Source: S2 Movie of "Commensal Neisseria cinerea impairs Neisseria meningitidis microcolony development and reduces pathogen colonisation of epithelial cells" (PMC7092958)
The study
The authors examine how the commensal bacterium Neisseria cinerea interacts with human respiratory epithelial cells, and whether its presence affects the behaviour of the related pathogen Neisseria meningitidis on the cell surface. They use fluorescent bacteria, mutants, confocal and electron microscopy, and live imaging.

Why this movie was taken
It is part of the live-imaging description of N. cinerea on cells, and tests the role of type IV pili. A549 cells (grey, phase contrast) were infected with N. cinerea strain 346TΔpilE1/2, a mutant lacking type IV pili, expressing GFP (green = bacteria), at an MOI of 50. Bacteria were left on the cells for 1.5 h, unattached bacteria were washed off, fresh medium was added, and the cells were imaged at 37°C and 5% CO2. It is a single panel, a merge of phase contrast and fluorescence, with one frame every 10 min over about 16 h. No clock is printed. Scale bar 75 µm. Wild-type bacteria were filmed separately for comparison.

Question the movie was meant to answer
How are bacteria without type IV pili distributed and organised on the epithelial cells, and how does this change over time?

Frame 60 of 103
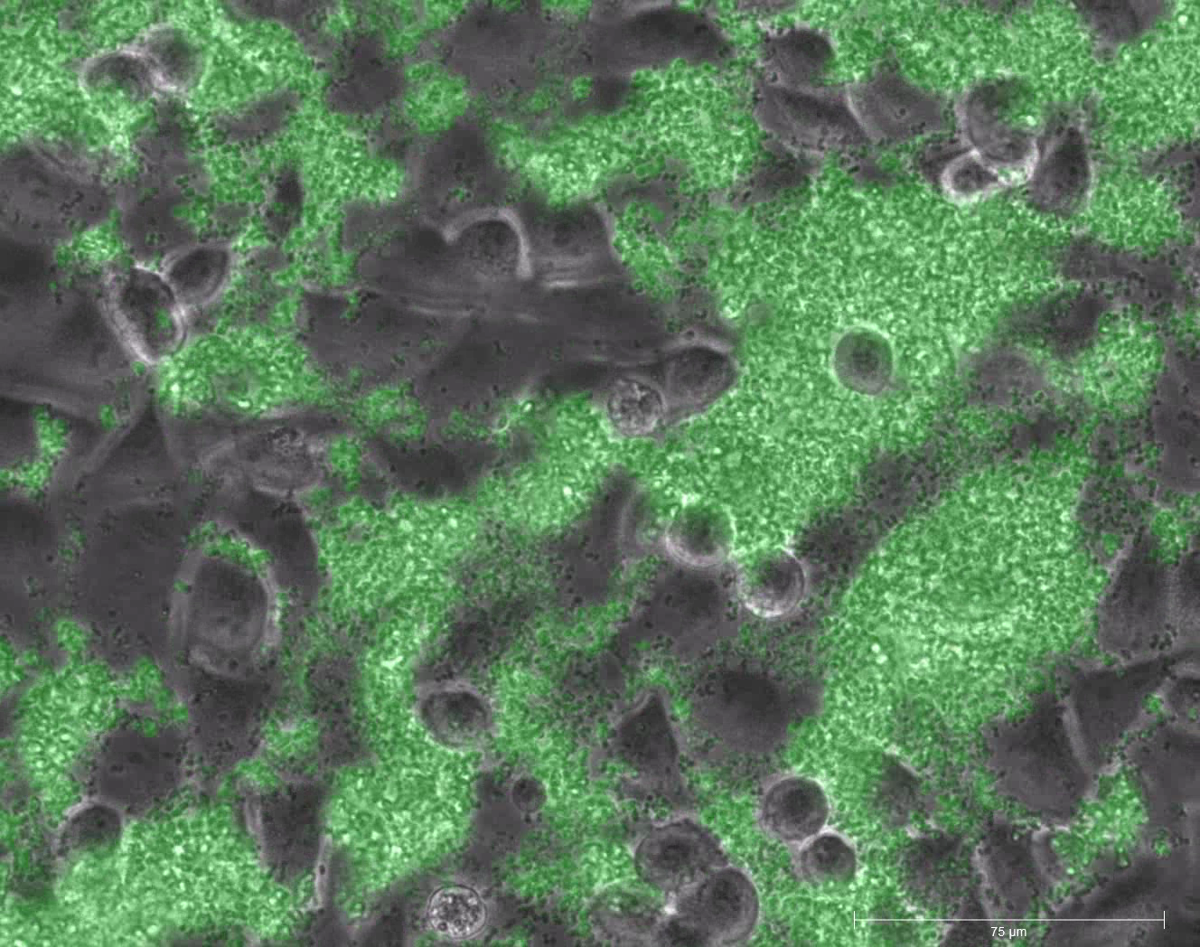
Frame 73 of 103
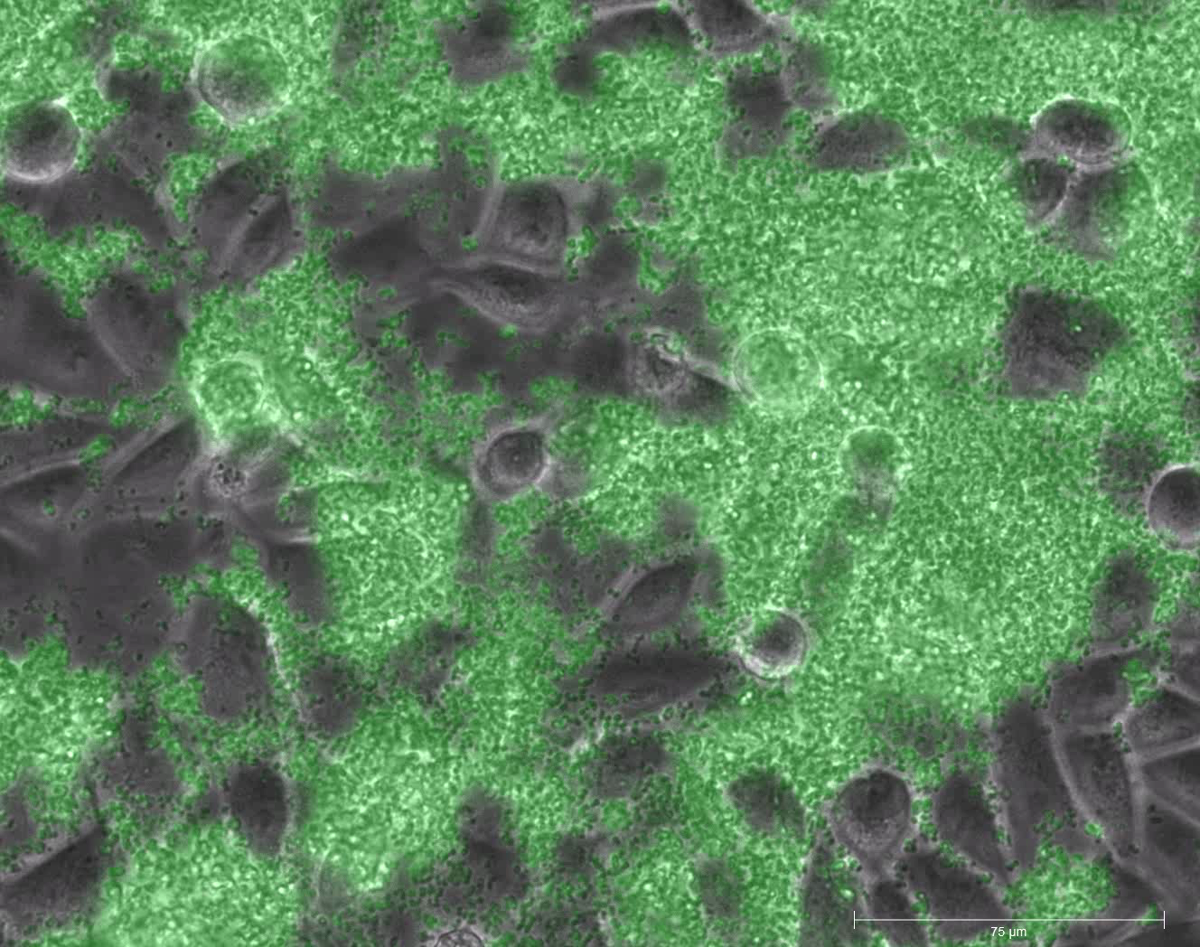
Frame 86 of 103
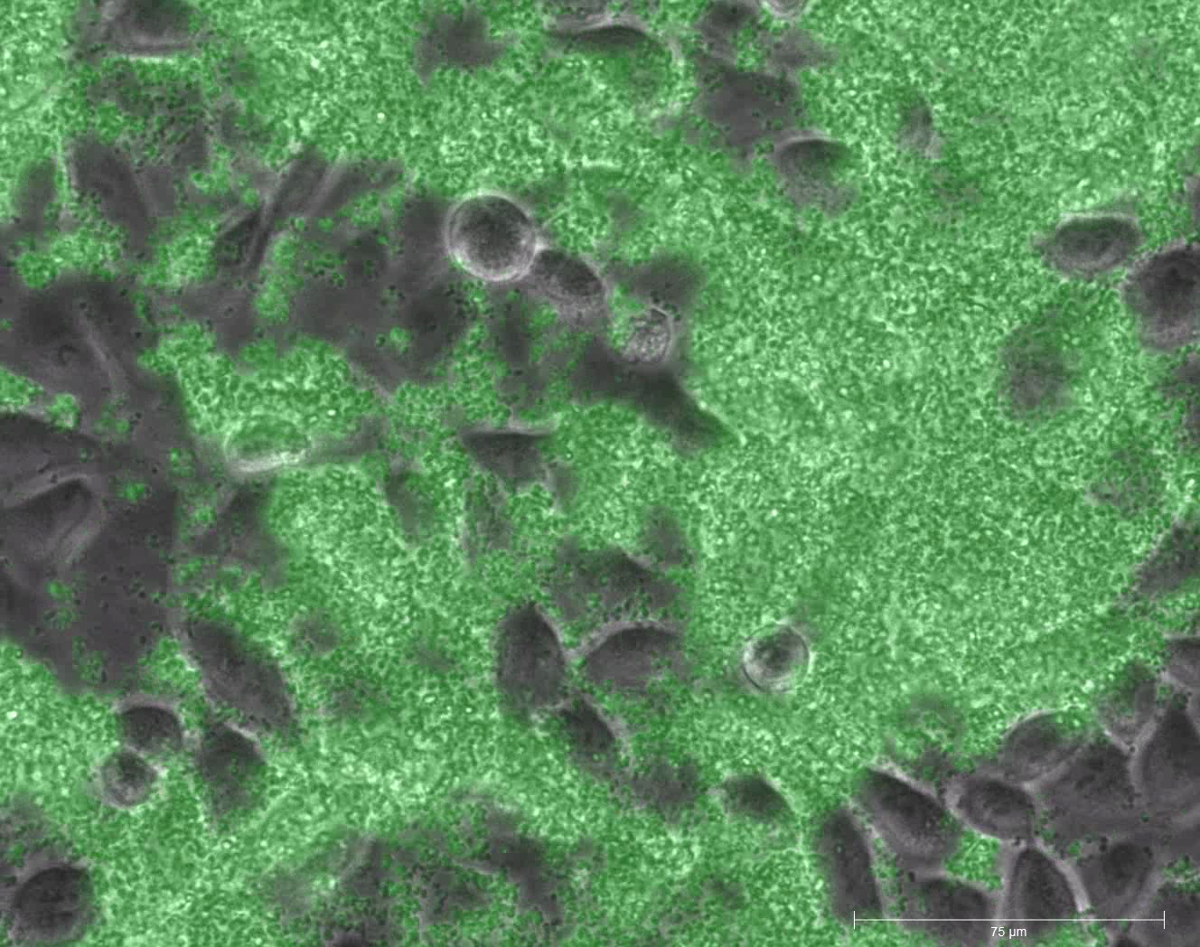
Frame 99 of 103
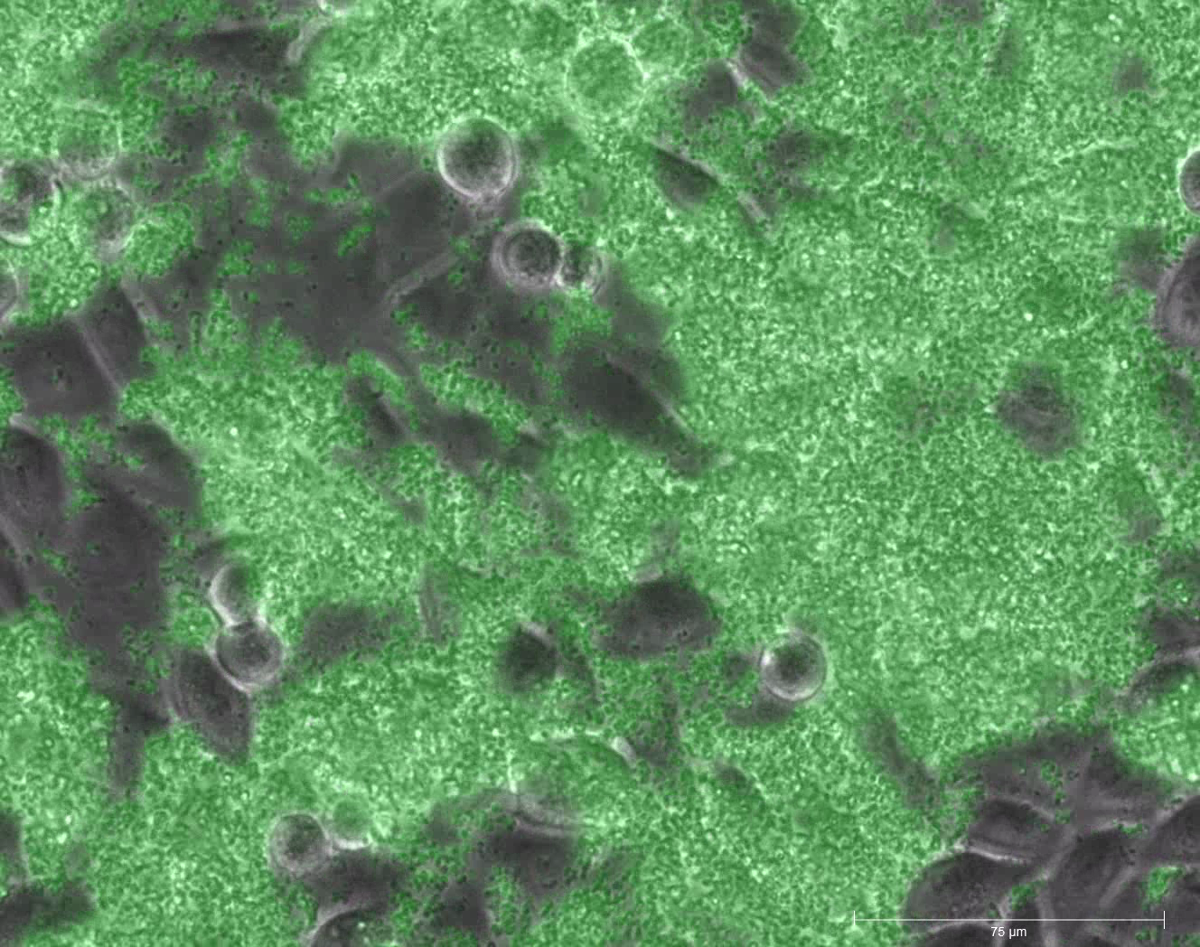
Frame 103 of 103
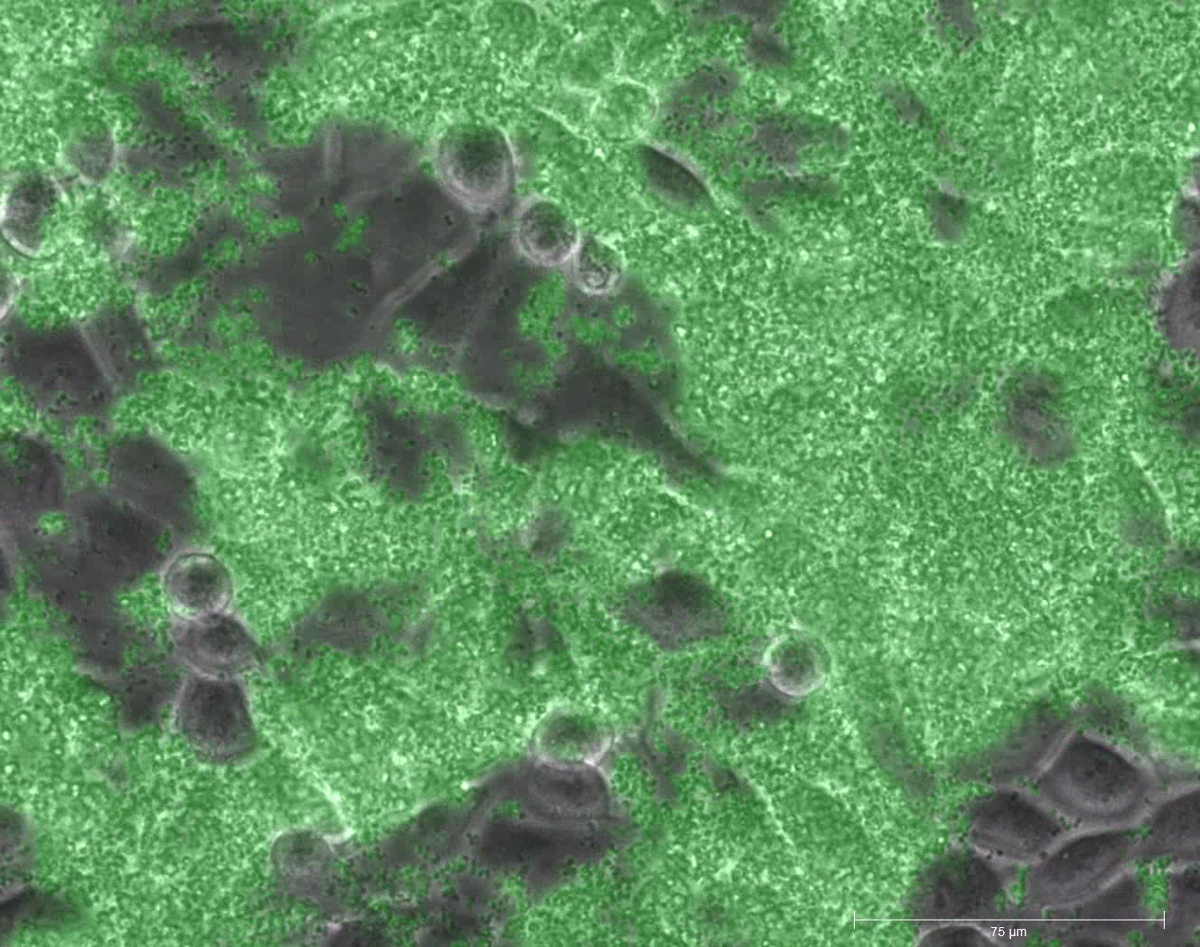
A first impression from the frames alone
An area already being colonised clears again late in the movie. Seen: many small GFP clusters and diagonal streaks, roughly parallel to the host cells' long axes, lie across the island at frames 82-94. By frames 100-103 its middle is barer while the surrounding lawn stays dense. Growth alone predicts the opposite. Inference: spreading or sliding host cells may sweep the clusters aside, new membrane may dilute them, or bacteria may be shed or taken up. The frames do not separate these.

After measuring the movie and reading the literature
Colonised patch thins again; cause not settled
Late in the film, one partly colonised patch of human cells becomes barer while bacteria stay dense around it; shifting host cells are the likeliest reason, but a test for bacteria piling up next door did not support simple sideways transport.

The test that the favoured explanation most needed came out against its simplest form. If moving host cells merely slid bacteria aside, ground around each loss should gain unusually much. It beat matched background in only 6 of 33 printed losses in this movie and 7 of 31 in S3. At the named island the surrounding ring gained 0.17 against 0.32. Optical flow does not help either, because the lawn control also appeared to move.

The observation itself holds, in part. A549 cells keep crawling, rounding and re-spreading while pilus-less Neisseria cinerea grows into a lawn. In the island's middle, GFP-positive area falls from 47% at frame 88 to 22% at frame 103, while the lawn stays full. All four thresholds agree. Phase granularity falls to that of a bare cell, and lawn sharpness is steady, so this is not just fading or defocus.

It is not a single late reversal. The same box had dropped from 59% to 27% between frames 65 and 80, then refilled. Frames 97-100, with the streaks, are partly a brief rise. The larger island box stays near 50% from frame 91, and ground to the left fills in.

Local losses are common. Four successive intervals gave 10, 10, 6 and 9 in this movie and 8, 7, 9 and 8 in S3; wild-type S1 had 1, 3 and 8 in the three intervals printed. It is therefore not specific to bacteria without pili.

I looked at the 17 late losses in S2 and S3. In about 13, a host-cell body or bare cell surface comes to occupy the place, but this reading was unblinded, without control sites, and the named island is among the unclear ones. Kymographs show bacterial patches narrowing and shifting there, and in S3 one mat parts as smooth host surface fills the gap. Host-cell rearrangement, in a broad sense that includes dilution by spreading, remains the best explanation at about 60%. Release into the medium is about 20%. What is seen is the local fall and nearby shape change; the cause at this island is untested.

The paper describes spreading, not local loss. Fig 4C stops at 8 h. Fig 3, Fig 8 and S3 Fig do not plot the mutant's movement. The nearest opened work is bead transport on moving fibroblast surfaces; known Neisseria dispersal is pilus-built and synchronous. What remains new is small: local cover is reversible in these cultures. A membrane marker, faster imaging, fixed host cells and sampling of the medium would separate the causes.

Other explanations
1. Release into the medium: about 20%, raised after the ring test. For: rings mostly gain less than background, so part of the loss may leave the plane; phase granules vanish. Against: lawn unaffected and left strip gains. Medium not sampled.
2. Dilution by spreading membrane, or a cell sliding over/under bacteria: counted within the broad 60%; cannot be separated from carriage. For: smooth surface in the cleared patch.
3. Uptake or killing: about 3%. No direct support; no inside/outside staining.
4. Focus, jitter or display artefact for the whole effect: about 5%. For: blips at f85, f88 and f97 coincide with changes in phase granularity; green is near-saturated and compressed. Against: steady lawn sharpness, agreement of phase and GFP.
5. Remaining, mixed or undetermined: about 12%.
Selection: the region was chosen because it looked odd. Falls >0.1 occur in 17% of 59 overlapping, partly covered windows at f88-103, 0-7% earlier in S2, 0-4% in S3. The target is among the strongest (-0.25 to -0.33) but no significance is claimed.

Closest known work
Nearest opened: PMC5299216 (passages): small objects attached near the edge of fibroblasts are carried over the cell surface towards the nucleus with actin flow. Same: passive attached objects moved by host surface. Differs: beads on single 3T3 cells, not bacteria on a monolayer; and here carriage is not demonstrated. Left as new: only that cover by adherent N. cinerea on A549 cells is locally reversible in these movies.
PMC7092958 (opened, source): same movie; reports spreading, not local loss.
PMC5383330 (opened, passages): lactate-triggered synchronous dispersal of piliated meningococcal microcolonies. Same: late loss of Neisseria. Differs: pilus-built aggregates, synchronous; here local, lawn intact.
PMC5391109 (opened, passages): gonococci trigger shedding of endocervical cells. Differs: the cleared patch here still has flat host cells.
PMC2642725, PMC9257086 (search abstracts only): host-surface reorganisation against shear; squeezing-out of infected cells.
PMC4891991: not available in the open collection.
Seven searches (37 make eight in all) found no report of the exact case; this is a limited search.

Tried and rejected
Whole-island clearing: rejected. GFP loss without cell loss: rejected by phase granularity with bare-cell and lawn controls. General defocus: rejected by lawn sharpness. Conserved transport to neighbouring ground: not supported by the ring test, 6 of 33 in S2 and 7 of 31 in S3. Optical flow as evidence for a sweep: rejected, lawn control fails; the earlier uncorrected estimate is -18.5 px in x. Mutant-specificity: rejected, wild-type S1 also shows local losses. Density segmentation was unstable as islands merge and split. S6 as a repeat: no phase channel seen. Streaks aligned to host axis: not measured.

